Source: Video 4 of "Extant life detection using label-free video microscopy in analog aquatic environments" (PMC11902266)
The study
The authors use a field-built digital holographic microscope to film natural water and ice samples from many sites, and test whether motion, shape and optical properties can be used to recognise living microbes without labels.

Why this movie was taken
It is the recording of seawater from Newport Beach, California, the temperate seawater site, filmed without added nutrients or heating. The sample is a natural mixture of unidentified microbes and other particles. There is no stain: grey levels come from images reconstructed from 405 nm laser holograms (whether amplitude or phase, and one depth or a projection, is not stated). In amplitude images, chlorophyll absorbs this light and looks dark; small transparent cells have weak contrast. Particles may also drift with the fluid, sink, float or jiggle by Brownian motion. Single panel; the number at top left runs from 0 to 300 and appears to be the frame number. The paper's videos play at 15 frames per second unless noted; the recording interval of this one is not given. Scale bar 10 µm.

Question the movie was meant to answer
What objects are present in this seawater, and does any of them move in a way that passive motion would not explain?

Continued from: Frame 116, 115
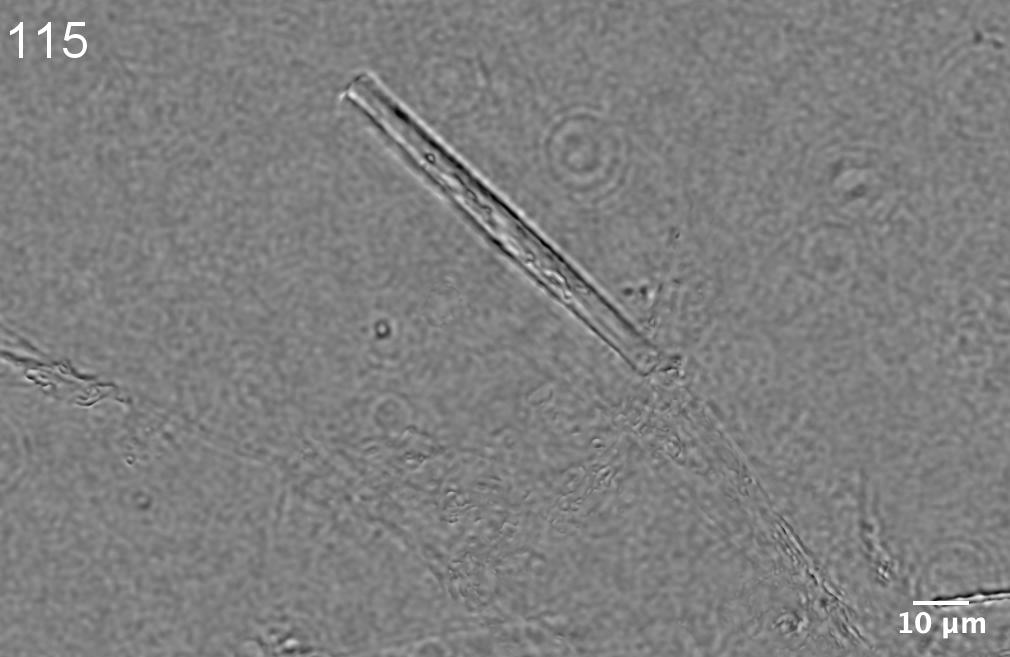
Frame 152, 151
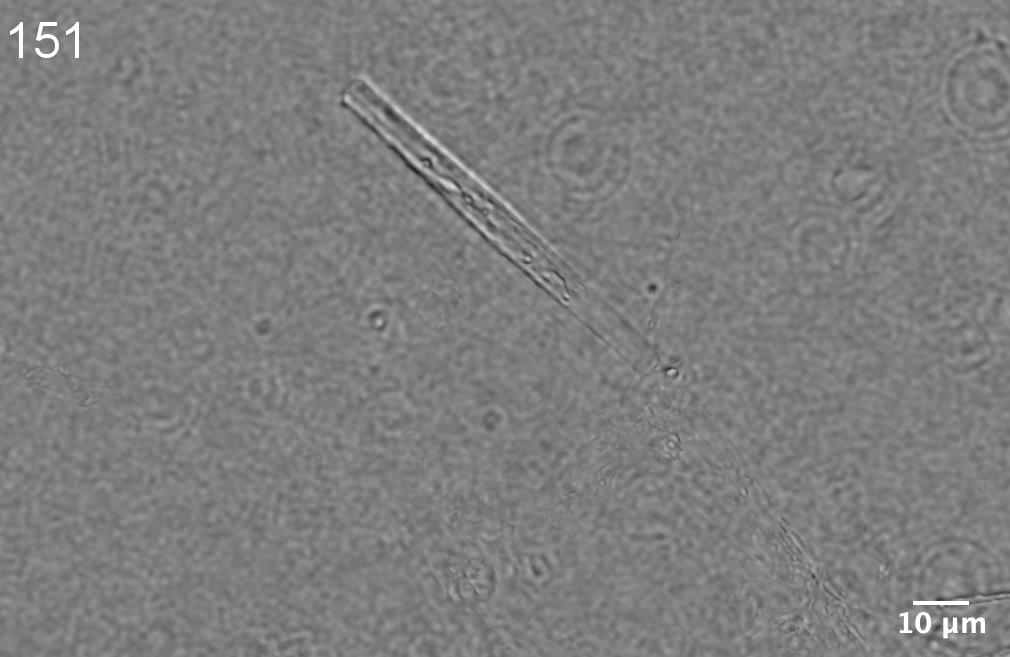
The microbe approaching the large rod turns sharply beside its base at clock 116 and runs across it toward the tip, about 37 µm in 11 frames on a nearly straight line. Near clock 128 it turns sharply again and recrosses the rod before fading at about 132. Over the same period another small body beyond the kinked strand covers nearly 20 µm in nine frames in a different direction. Two bodies moving 2–3 µm per frame on different headings, while the loose particle shifts about 1.5 µm in the whole interval, show swimming rather than shared flow.

The tethered rod swings slowly onward in its original direction, toward the loose particle's side. Its tip and outer granule shift a little over a micrometre, mostly after clock 133, and granules nearer the clump less, as a passive pivot would. The granules keep their spacing. Its former dark band fades as the opposite wall darkens, which supports a subtraction effect as the cell passes its average position, so the band should not map plastids.

The compact particle beside the junction, already visible near clock 78, stays within about a micrometre of its place and is probably held there; it could be a bacterium or debris.

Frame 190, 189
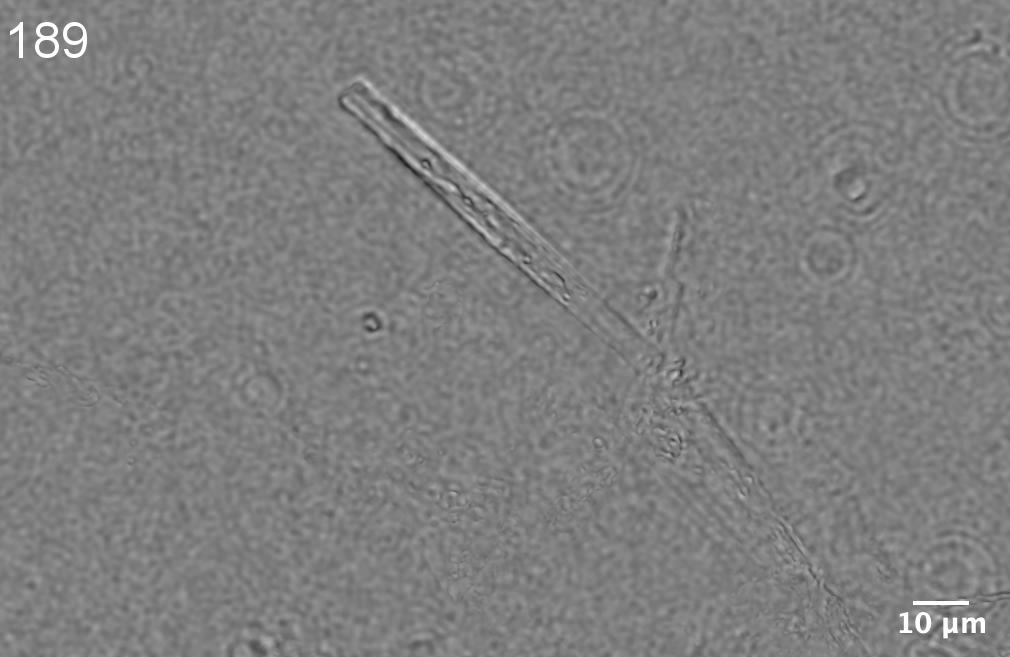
Microbes swim around the settled rod. At clock 151–160 one crosses open water at about 2.3 µm per frame and comes within roughly 5 µm of the loose particle, which hardly responds. From 155 another passes over the large rod's base and the side rod at about 4.3 µm per frame, reverses within a frame or two at 166, comes back, and crosses the large rod. Near 184 it reverses again and is recrossing the rod at 189. Each leg is about 30–45 µm, nearly straight or gently bent, at steady speed. Abrupt about-turns beside still objects cannot be drift or Brownian motion. They resemble the run-reverse swimming known in marine bacteria (PMC12173485), although the cell is not identified.

The tethered rod's tip and granules shift by well under half a micrometre, so neither gliding nor streaming shows. The side rod, granular mat and long strand return in place from about clock 164, which fits optical recovery rather than regrowth. The compact particle beside the junction then shifts roughly a micrometre toward the clump as it blurs, so it may be loosely held in mucilage. The loose particle moves about a micrometre away from the rod, within reach of Brownian motion.

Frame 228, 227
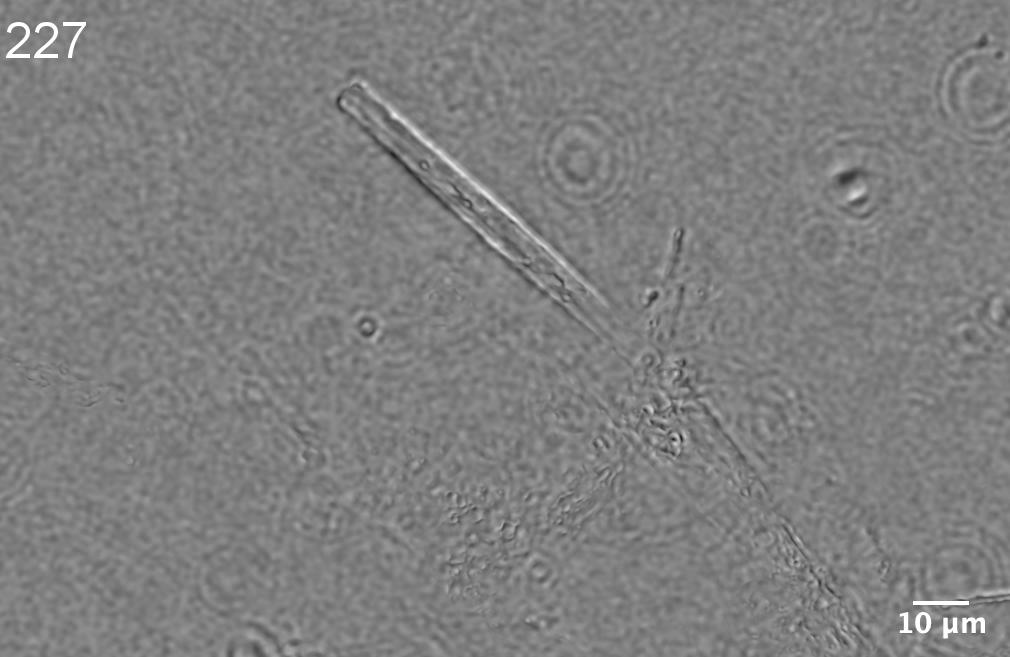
Swimming microbes keep crossing the water around the resting rod. The one recrossing it at clock 189 emerges on the far side, passes the side rod's free end by 195 and turns sharply before fading at about 198. From clock 201 to 215 a body on that far side covers nearly 50 µm at about 4 µm per frame, curving away from the rod. From 204 to 218 another, on the loose particle's side, follows a curved path of some 25 µm at about half that speed. These two run roughly parallel, so flow alone might be suspected, but their speeds differ and the loose particle near one of them moves only about a micrometre. Swimming is the better explanation.

The tethered rod's tip and granules shift by less than half a micrometre with spacing intact, showing neither gliding nor streaming. Its basal walls fade again as the clump and granular mat strengthen in place, more like an optical change than growth. The compact particle beside the junction blurs, then sharpens within a micrometre of its earlier place, supporting loose attachment. From about clock 208 the side rod looks several micrometres shorter, but its outer end was already faint, so fading or tilt is likelier than contraction.

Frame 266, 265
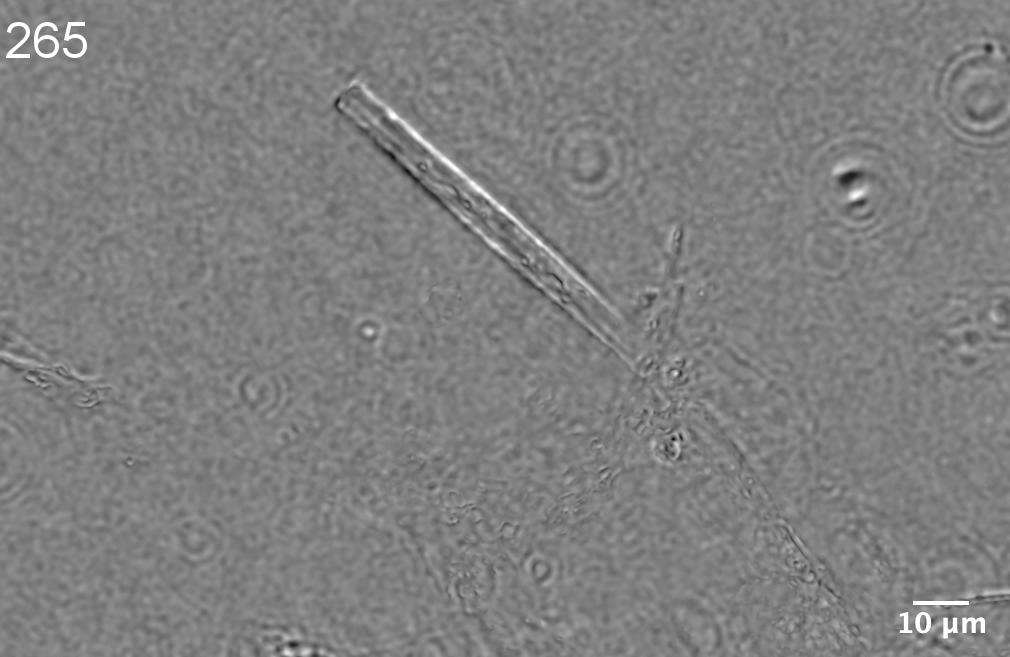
The tethered rod stays anchored and shows no activity of its own, and no swimming microbe can be followed in the open water during this interval. Swimmers may have left the focused layer. The rod's tip and internal granules shift by less than half a micrometre and keep their spacing, so gliding and cytoplasmic streaming remain undetected. Its basal walls are visible again by clock 233, without the tip or granules advancing, so the cell has not lengthened.

The loose particle moves only about a micrometre, but its dark centre turns bright by about clock 259. That probably marks a small shift in depth, within reach of Brownian motion or sinking. The ringed particle across the rod shifts about 1.5 µm, also explicable passively.

In the clump, a rounded body about 5 µm wide with dark granules becomes clearer in place; it could be a small cell or a knot of debris. The side rod's faint outer part seems to return briefly near clock 240, supporting fading over contraction. A ringed body near the kinked strand becomes distinct from about clock 250, and another farther along appears near 260; both hold their places to 265, unlike the swimmers seen earlier.

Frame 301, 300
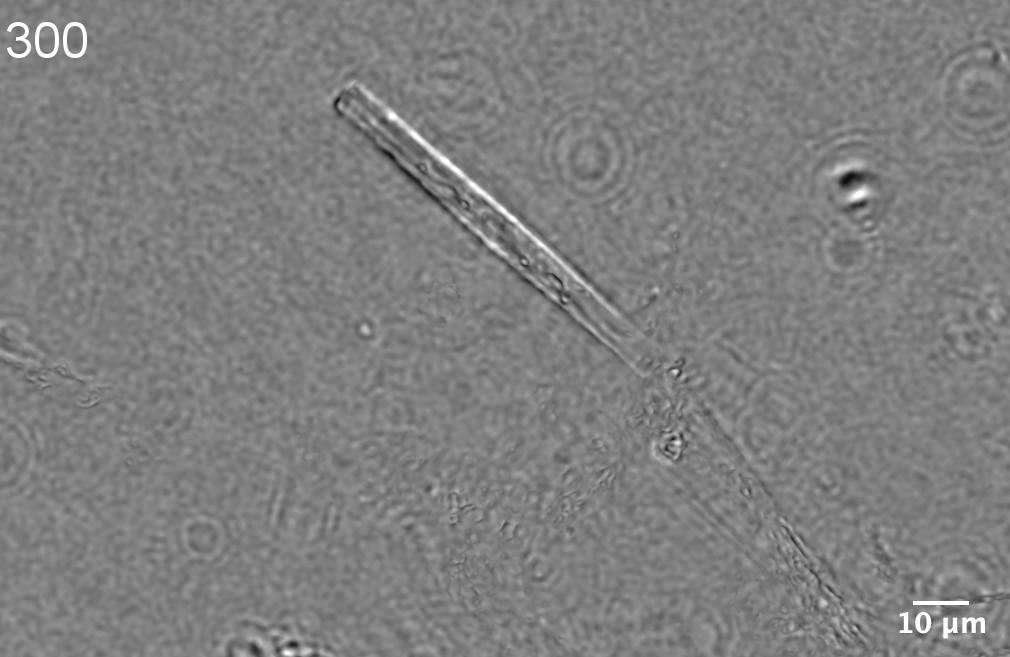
The tethered rod ends the movie anchored and without visible activity. Its tip and internal granules hold position, so neither gliding nor cytoplasmic streaming appears. The loose particle shifts by less than a micrometre, within reach of Brownian motion, and again no swimming body can be followed.

The side rod fades in place between about clock 271 and 282, leaving a faint trace of its outer end, while the lengthwise lines of the paler body strengthen. As before, this is probably optical rather than detachment or growth. The rounded body in the clump keeps its place and shows no contraction. One ringed body near the kinked strand fades by about 271 after lying still; the other, farther along, stays and creeps only about a micrometre after clock 270, as weak flow or jiggling could produce.

The movie therefore supports a probable diatom that moves only passively among debris, in water where smaller microbes swam actively between about clock 26 and 218. The rod's own stillness does not show that it is dead: many diatoms do not glide, and anchored cells can be alive.

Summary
The system is a small aggregate of probable microbes and detritus in seawater, with microbes swimming around it. Its main member is a stiff rod 70–75 µm long with granular contents, probably a pennate diatom. One end meets a clump, probably held by mucilage, so water movement pivots the rod rather than carrying it away. From clock 0 to 8 its free end swings more than 6 µm while the base holds, and a loose particle moves about 5 µm in a similar direction. Both turn back at clock 9–10; the tip retreats about 2 µm by about 40, then creeps forward again, passing its clock 8 position by about 151 and reaching more than a micrometre further by 300. The early, shared motion fits weak back-and-forth flow on a flexible tether. The granules keep their spacing, so no cytoplasmic streaming is seen. Mats and strands fade and return in place, most likely an effect of background subtraction or focus.

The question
The movie shows a probable diatom (outline and contents at 0, 68 and 300), a granular clump, strands, a thin side rod (0, 8), a paler elongate body and small bodies one or two micrometres wide. None can be identified firmly.

Yes, some objects move in a way passive motion does not explain. Followed frame by frame, small dark bodies in open water run on straight or curved paths at about 2–4 µm per frame, with sharp turns, at clock 26–62, 90–132, 115–124, 151–160, 155–198, 201–215 and 204–218. Some of these may be the same cell returning, but two are present at once on at least three occasions. The clearest reverses at 166 and again at 184 and keeps about 4.3 µm per frame throughout. Neighbours stay put meanwhile: the loose particle typically moves about 0.2 µm per frame. Flow and Brownian motion cannot produce this, so these are swimming microbes. If the recording was made at the 15 frames per second of playback, which is not stated, they swim at roughly 30–65 µm per second, within the range reported for bacteria (PMC12173485).

The rod, side rod, strands and loose particle move only passively. Lack of movement does not show that the rod is dead.

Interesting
1. The swimmers' about-turns (166, 184) resemble the run-reverse and flick swimming of marine bacteria with one flagellum (PMC12173485). I am confident of swimming, less so that they are bacteria and not tiny flagellates. In other coastal seawater, particle-rich samples also gathered free-living chemotactic bacteria (PMC8047139), so these may be foraging near the aggregate, but nothing here shows attraction. Three-dimensional tracking with and without the aggregate, and flagellar staining, would test both ideas.

2. The rod's contents may include plastids. At clock 0, displaced from its later resting place, it looks dark along most of its length, and the bright ghost beside it lies where it later rests, as subtraction of a dark cell would produce. I am moderately confident of real contents, less so of plastids. Unsubtracted holograms, chlorophyll autofluorescence and a viability stain would help.

3. The rod, side rod and paler body meet at one clump, and this junction acts as a compliant hinge (0 to 40). I am fairly sure of the pivot, but not of its material, nor whether the members form a colony or a chance tangle. Electron microscopy of the cases, and controlled flow before and after polysaccharide-digesting enzymes, would test this.

